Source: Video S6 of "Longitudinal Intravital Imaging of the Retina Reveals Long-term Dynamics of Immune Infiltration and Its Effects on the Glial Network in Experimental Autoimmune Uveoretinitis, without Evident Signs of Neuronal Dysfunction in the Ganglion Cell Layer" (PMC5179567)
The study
The authors build a two-photon setup to image the retina of living, anaesthetised mice repeatedly over weeks. They use it in experimental autoimmune uveoretinitis, an autoimmune eye inflammation induced by immunising mice with a retinal protein peptide (IRBP 1–20).

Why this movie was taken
It is one of a series following CX3CR1+/− EGFP mice at set days after immunisation. By its caption this one is day 7, before clinical onset; the frames carry no day label. Green: EGFP in CX3CR1+ cells (microglia and macrophages). Red: blood vessels, labelled with injected rhodamine dye; the main vessels meet at the optic nerve head. Single panel; a volume about 1,400 × 1,400 × 300 µm was acquired every minute, with printed clock from 0 to 19 min. Scale bar 300 µm. Thin coloured lines ending in a dot are drawn on the images, probably cell tracks.

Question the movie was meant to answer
What shapes do the green cells have, do any move over about 20 min, where and in which direction, and does the red vessel label change?

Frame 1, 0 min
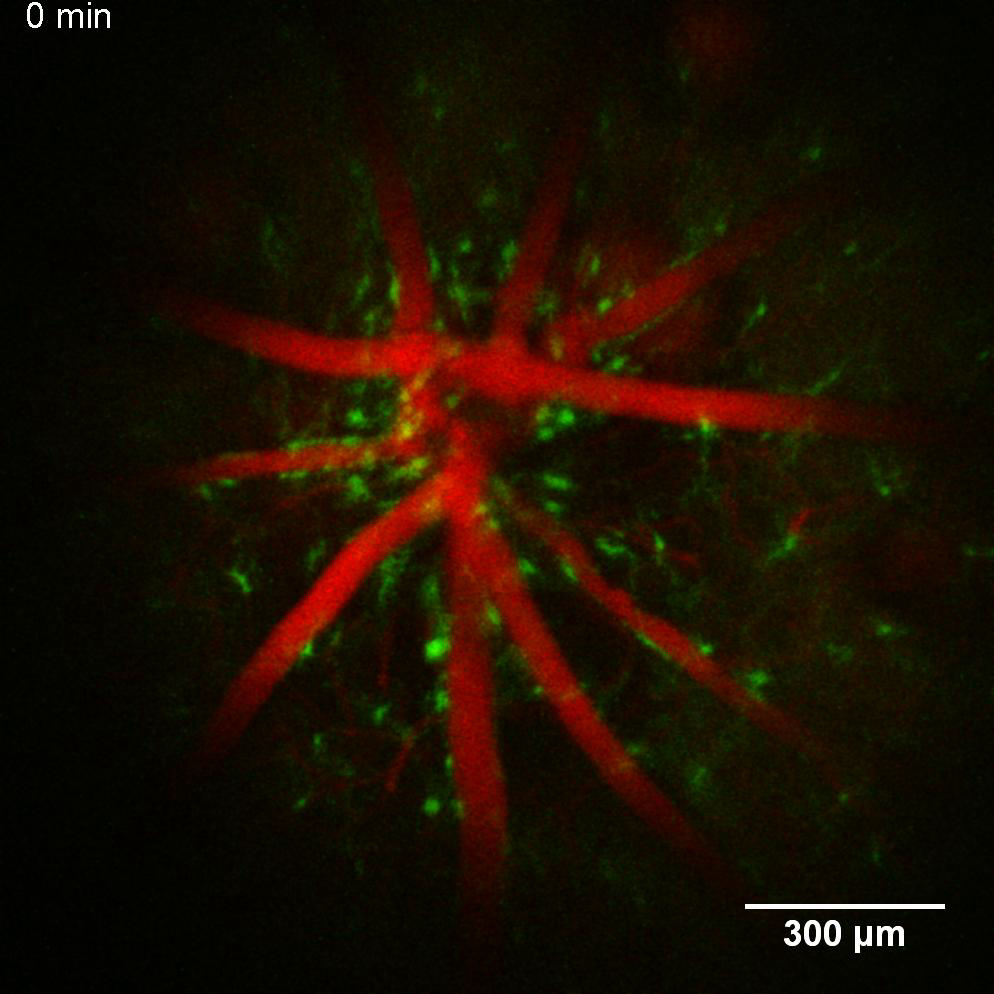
The retina is a neural tissue sealed off by a blood–retina barrier, supplied by arteries and veins that radiate from the optic nerve head, with finer capillaries between them. Resident microglia normally hold fairly fixed positions and survey their surroundings with thin, moving processes, while macrophages sit along vessel walls and at the disc. CX3CR1-driven EGFP marks both, and also some blood monocytes, so the reporter alone cannot separate residents from recruits. In this model, T cells primed against IRBP outside the eye later enter and attack the retina. The movie, from day 7 by its caption, asks whether myeloid cells are already mobilising before clinical disease.

The large vessels still hold their rhodamine, with clear edges and mostly dark tissue between them, so no gross leak is evident; the few hazy patches may be out-of-focus vessels. EGFP+ cells gather around the disc and line several vessels, where overlap with the dye could mean contact with the wall or simply superposition in depth. Many near the disc are compact or elongated, and a few beside one large vessel are rounded, whereas some farther out are branched, one sending a process roughly 80 µm into the tissue. This suggests early perivascular activation or recruitment, but normal macrophages also favour these sites, and finer processes may be unresolved. Motility cannot be judged yet.

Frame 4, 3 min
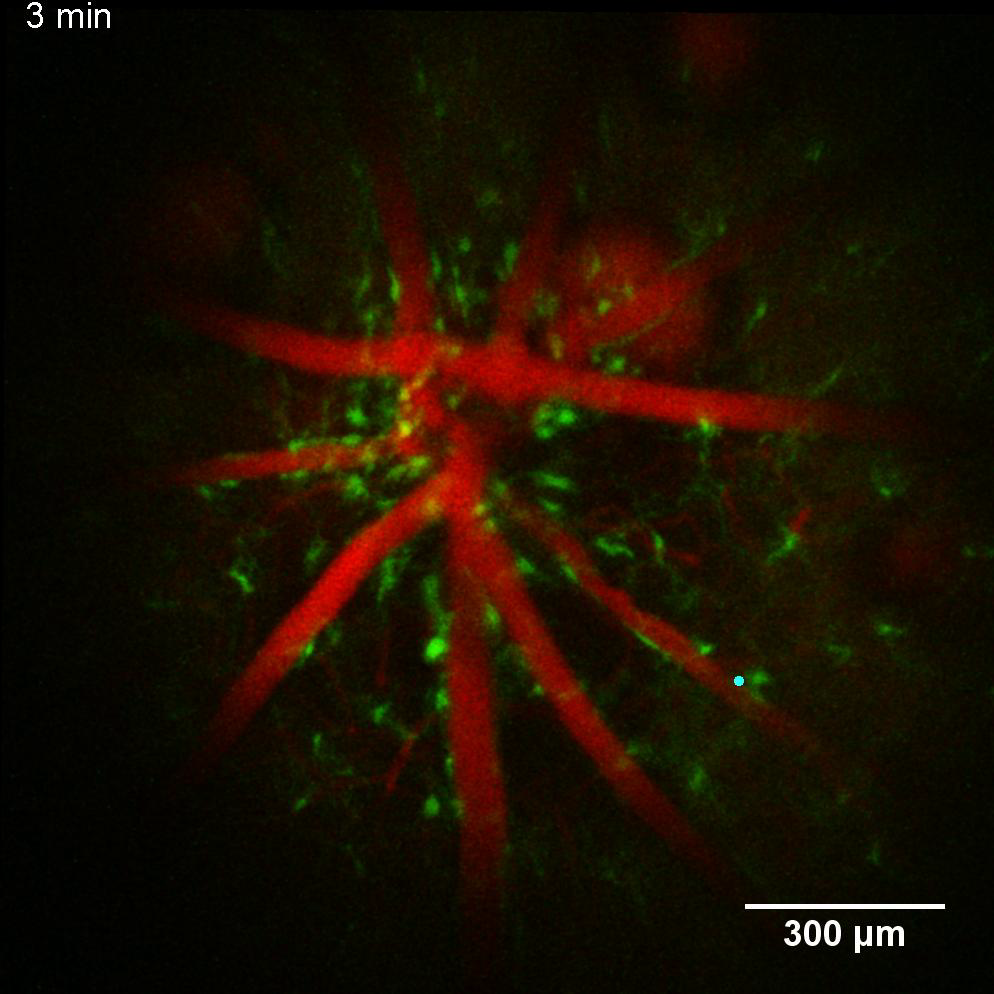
Most EGFP+ cells hold their positions over these three minutes. The rounded cells beside the large vessel, the perivascular cells and the branched cells farther out keep the same arrangement, with no collective movement toward or away from the disc. Compact shape therefore does not mean rapid migration here: these may be settled macrophages, or activated cells pausing at the vessel wall. Fine process surveillance could continue below this resolution.

One possible exception is marked by a new track point at the edge of a narrower vessel, next to an EGFP+ cell already present at the start. The point has no trail and hides what lies beneath it, so it does not yet show crawling or exit from blood.

Rhodamine haze strengthens in several separate patches, most clearly beside the disc, while some distal vessels dim. Local leakage could brighten a patch, but these opposite changes, with large vessel edges still clear, fit a small shift in imaging depth better than barrier failure.

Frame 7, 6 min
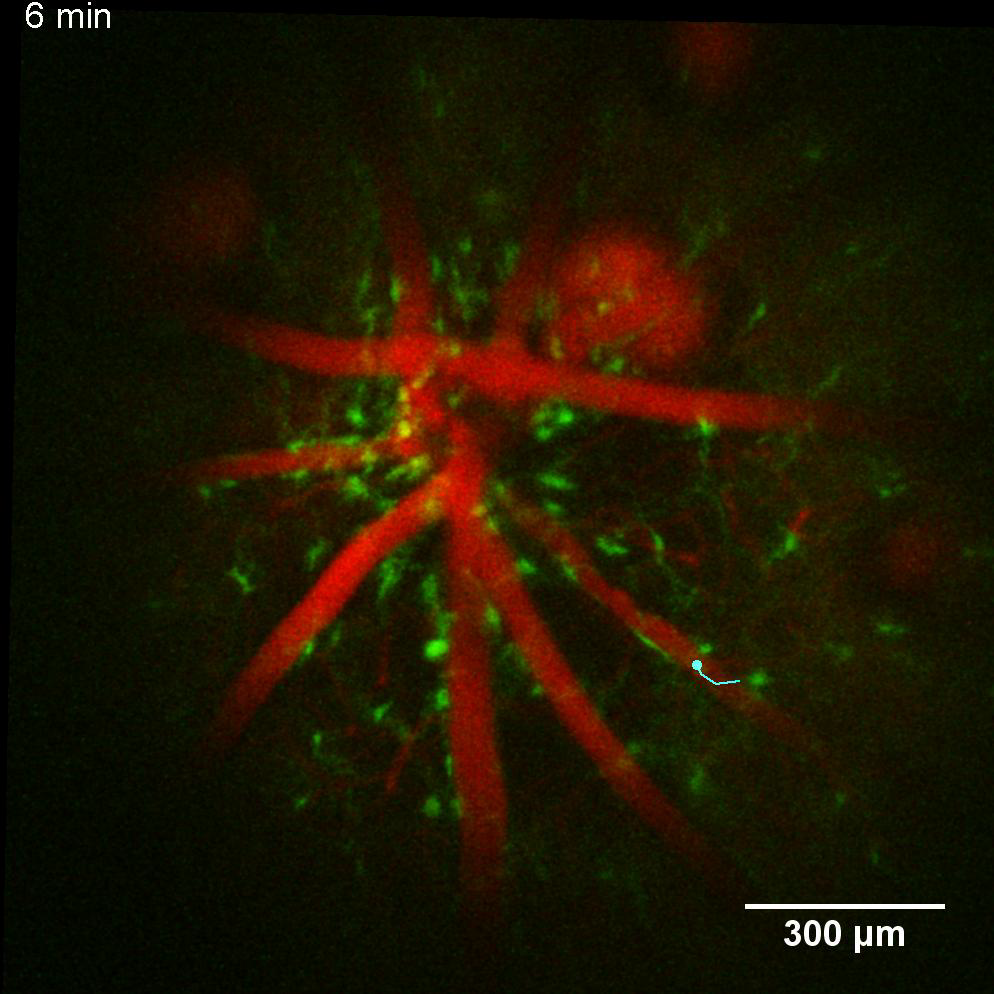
One tracked cell is now moving along the narrower vessel, while its EGFP+ neighbours hold position. Its track covers about 75 µm in three minutes, heading toward the disc and shortening at each step, from roughly 35 to 15 µm per minute. The EGFP+ cell next to the starting point has not moved, so the track belongs to a different cell. This pace is far slower than free blood flow and fast for a tissue macrophage. Patrolling CX3CR1-high monocytes average about 9–17 µm per minute in small vessels of other tissues and about 36 in the carotid artery (PMC5742122), so this cell falls within that range. Intraluminal crawling is therefore my best guess. Movement outside the wall is also possible, because the marker hides the cell and depth is unclear; no exit from blood is shown.

The perivascular and branched cells show no matching shift, so mobilisation remains exceptional. The rhodamine patch beside the disc brightens within much the same outline as the vessel crossing it fades, which favours altered focus there over spreading leakage.

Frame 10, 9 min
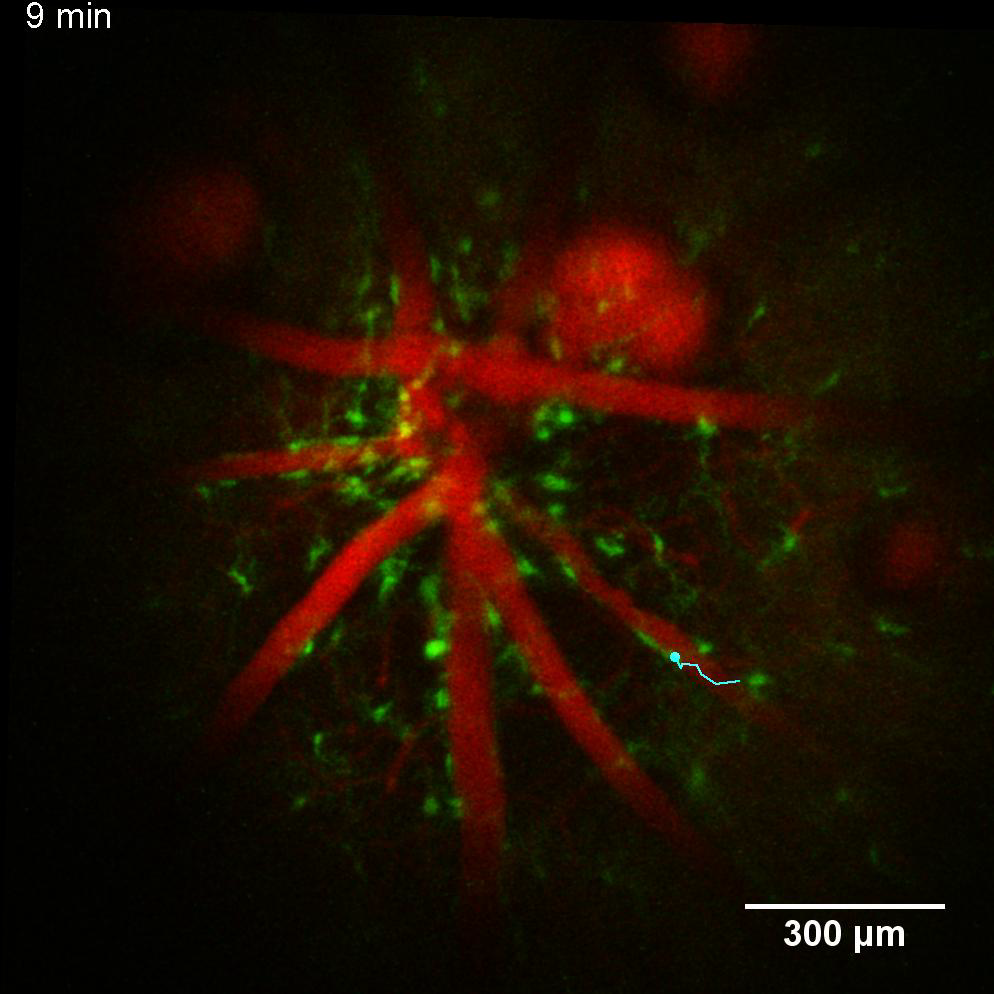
The tracked cell goes on crawling toward the disc, but haltingly. It moves about 20 µm, nearly stalls and turns for a minute, then advances again, netting about 35 µm in three minutes against 75 µm before. The earlier steady slowing was therefore part of a stop-and-go pattern, as expected of a cell repeatedly adjusting its adhesion or probing its surroundings. Its path stays near one vessel margin and has reached the end of an elongated EGFP+ cell lying along that wall. The two may be in contact, though overlap in depth would look the same. Crawling inside the wall and movement just outside it both fit; the earlier patrolling-monocyte reading remains a guess.

The surrounding perivascular, rounded and branched cells keep their places, so motility is still confined to one tracked cell. The rhodamine patch beside the disc brightens again without spreading, while distal vessels dim, so there is still no convincing leak.

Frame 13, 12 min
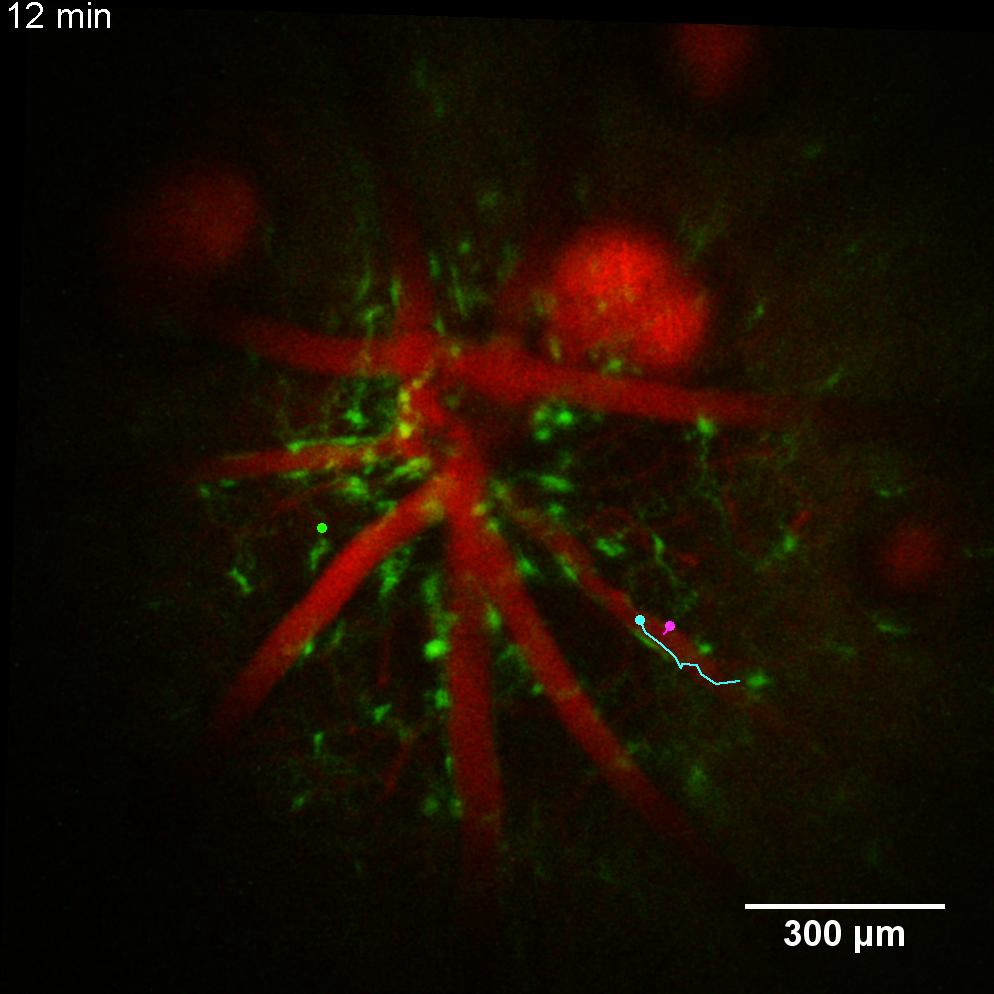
The first tracked cell has resumed fast crawling toward the disc, covering about 75 µm in three minutes: roughly 30 µm per minute for two minutes, then about 20 as it bends. This supports stop-and-go crawling. It travels along the elongated wall cell, which stays put, so any contact neither halts it nor drags its neighbour.

A second tracked cell appears at 11 min over the same vessel, about 30 µm from the first, and moves about 15 µm across the vessel's width rather than along it. Two motile cells here could mean locally adhesive endothelium, but one short step cannot separate crawling inside the vessel from movement over its outer surface. A third point, still without a trail, lies between large vessels near a branched cell, so it could be in a capillary or in tissue.

Most other EGFP+ cells hold position. Rhodamine now falls in all the major vessels, by nearly a fifth in three minutes, while EGFP+ cells beside the lower vessels keep their brightness. That points to less dye in the plasma more than to altered focus, although above the disc both labels fade and focus probably contributes. The patch beside the disc stays bright and does not spread, still no sign of leakage.

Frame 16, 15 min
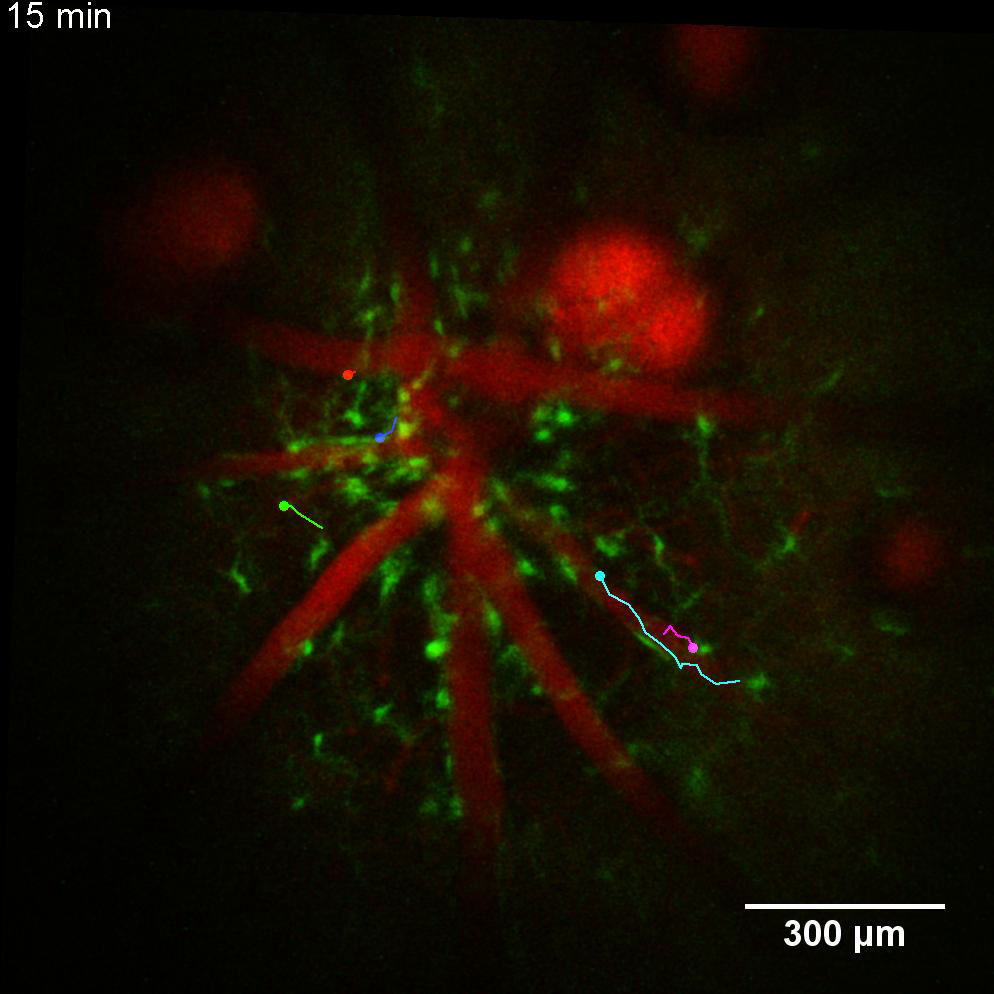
A small mobile population now stands out from the stationary EGFP+ network, so motility is less exceptional than my earlier notes suggested. The first tracked cell crawls about 90 µm farther toward the disc, at a steady 30 µm per minute. The second has turned and moves along the same vessel away from the disc, at about 15–20 µm per minute. Opposite travel on one vessel argues against passive carriage by blood and fits active crawling. In other tissues, patrolling monocytes crawl both with and against flow (PMC5742122), though movement outside the wall remains possible.

The tracked cell between the large vessels makes one fast step of about 40 µm, then slows to roughly 10 µm per minute. Two more tracks start near the disc, at 13 and 14 min, and head outward. These divergent paths suggest local patrolling rather than convergence on the disc, but starting tracks do not prove new arrivals from blood.

Perivascular and branched cells hold position. Rhodamine has dropped to about 60% of its starting level in the large vessels, without spreading beyond their edges, while EGFP below the disc is undimmed. Falling plasma dye explains this better than lost focus.

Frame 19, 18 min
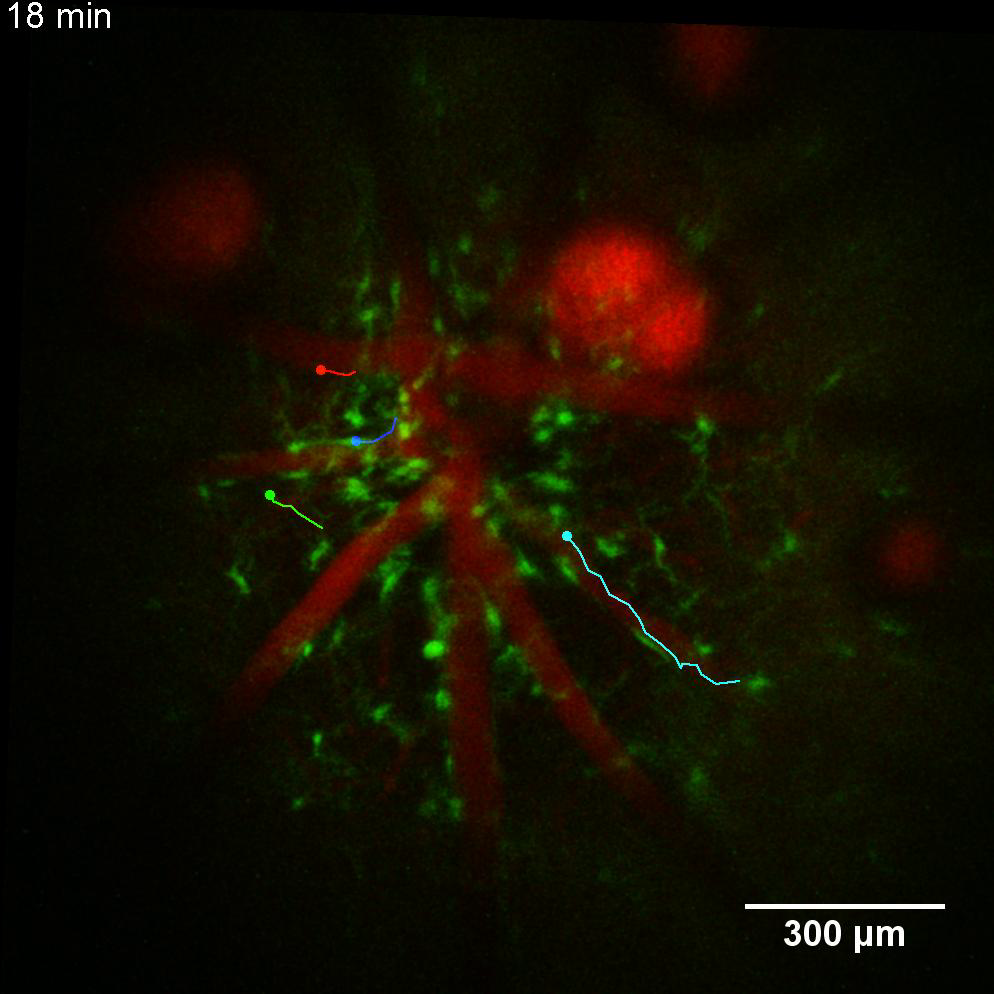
The mobile cells keep crawling along vessels in several directions, which supports local patrolling rather than a drive toward the disc. The first tracked cell advances another 75–80 µm toward the disc, slowing to about 20 µm per minute before returning to 30. The two tracks near the disc now clearly lead outward at a steadier 12–15 µm per minute, one along the margin of a large vessel and one beside an elongated EGFP+ cell on a narrower vessel. The cell between vessels nearly pauses, then moves again, as adhesive crawling would allow.

The second tracked cell slows to about 10 µm per minute, quickens to nearly 20, then its track ends after 17 min, with no distinct EGFP+ body at its last position. It may have detached into the blood or moved out of the imaged depth, or tracking may simply have lost it; exit into tissue is not shown.

A branched cell against another large vessel grows a bright swelling near the base of its process, about 30 µm from a soma that stays put. This is probably process remodelling, though a neighbour entering the imaged depth could look similar. Other rounded, perivascular and branched cells keep their places. All the major vessels dim further without spreading haze, so there is still no sign of leakage.

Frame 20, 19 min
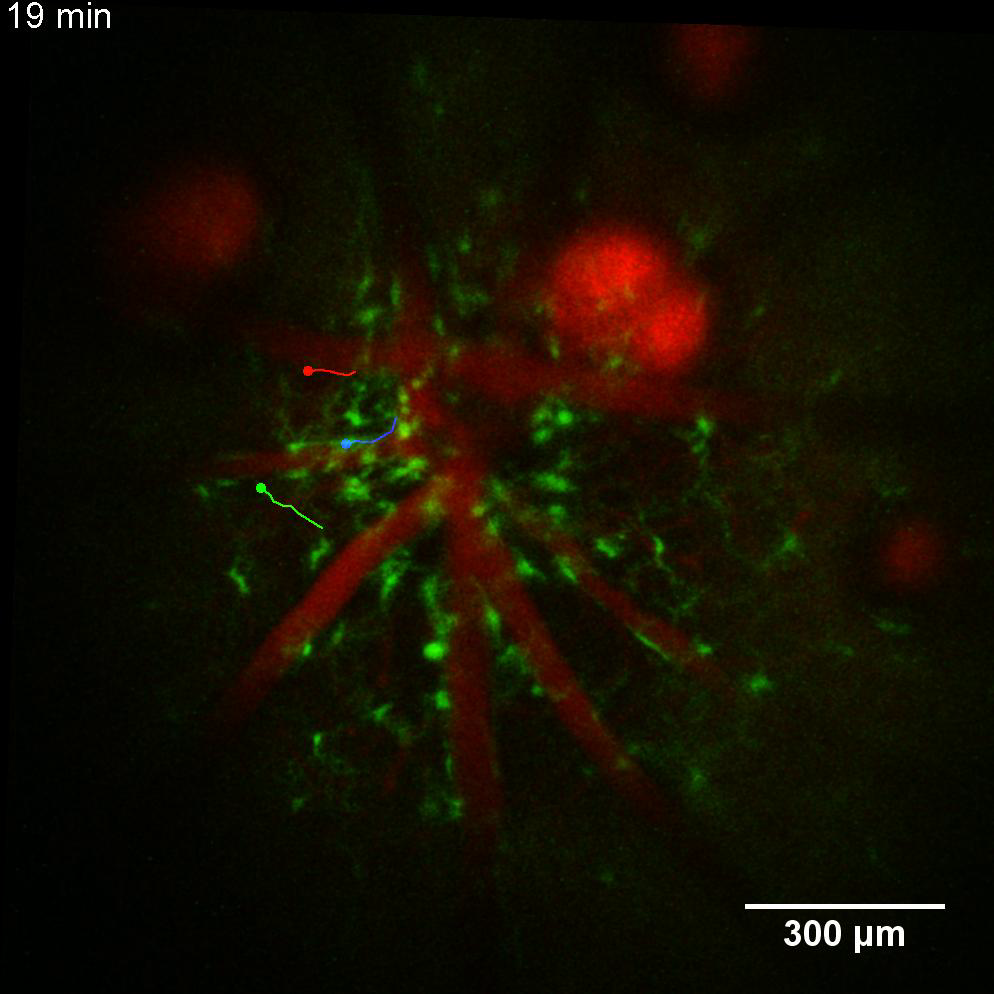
The three cells still tracked keep crawling outward from the disc, at about 15–20 µm per minute, including the one between the large vessels, which has picked up again after its near pause. Neighbouring EGFP+ cells stay fixed, so this is locomotion, not tissue drift. The swelling beside the branched cell on the large vessel is brighter still, so settled cells may also be remodelling.

The first cell's track has ended after about 340 µm of net travel toward the disc in 15 minutes. No distinct EGFP+ body lies at its last position, so it may have detached into flow, changed depth or simply been lost by tracking. The elongated cell it passed remains stretched along the vessel margin.

Over 19 minutes, day 7 therefore shows a mostly settled perivascular and branched population with a few motile cells. Rhodamine in the vessels has halved, but the tissue between them has not brightened, so there is no convincing leakage. Crawling monocytes patrolling a largely intact endothelium are my best guess. This movie cannot place them inside the wall or say whether immunisation provoked them, which needs an unimmunised comparison.

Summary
The retina keeps a standing network of CX3CR1-EGFP+ microglia and macrophages around vessels whose barrier normally excludes plasma and limits immune cell entry. At day 7 this network is largely settled. From 0 to 19 min, compact and elongated cells crowd the disc and line vessels, branched cells sit farther out, and nearly all hold position.

A small mobile population crosses this fixed background. One tracked cell crawls along a narrow vessel toward the disc from 3 min, nearly stalls at 8 min, then resumes, covering about 340 µm net by 18 min. From 11 min a second tracked cell steps across the same vessel, then travels away from the disc. Three more tracks, starting at 12–14 min, head outward at roughly 10–20 µm per minute after some faster or hesitant steps. Patrolling monocytes crawl at about 9–17 µm per minute in small vessels elsewhere and about 36 in the carotid artery (PMC5742122), so they remain my best guess. Rhodamine falls by about half in the vessels without a diffuse halo, while discrete patches brighten.

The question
The movie answers it partly. Shapes are clear at 0 and 19 min: rounded, compact, elongated along vessels, and branched; the longer processes are visible, the finest are not. Movement is shown by tracks at 6, 12, 15 and 19 min: five tracked cells, four over or beside vessels and one between large vessels, with one heading toward the disc and four away. Markers hide the cell bodies, so motility rests largely on the authors' tracking, and position inside or outside the wall is unresolved. The vessel label does change: large vessels dim mostly after 10 min, to about 90% of the start at 9 min and 47% at 19 min, while patches brighten mainly over the first 10 min. Tissue between vessels does not brighten. In the day-21 movie of the same mouse, by its caption, it roughly triples over a similar time, so a rise of that kind would show. Focal leakage cannot be excluded.

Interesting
Two tracked cells crawl in opposite directions on one vessel (12–15 min). A locally adhesive endothelium could support patrolling both with and against flow. I am fairly confident of the opposite travel, but not of an intraluminal position. Faster, finer stacks with labelled endothelium, a monocyte marker and LFA-1 blockade would test it, alongside unimmunised mice.

Settled cells may change shape. A branched cell on a large vessel gains a bright swelling near its process base from 16 to 19 min, while one rounded cell beside another large vessel gradually fades and loses its compact outline from about 4 min as a brighter neighbour persists. Remodelling is likely for the first; a depth change is equally plausible for the second. High-magnification stacks of single cells would decide.

Vessels dim while EGFP+ cells below the disc keep their brightness, so falling plasma dye probably explains most of the loss; above and to one side of the disc both labels fade, so focus probably adds to it there. The rounded patches brighten, then hold their outlines, as dye pooling in a bounded compartment might, though a structure coming into focus could look similar. Confidence is moderate for the plasma dye and low for the patches. Axial sections, repeated dye doses and tracers of different sizes would separate them.

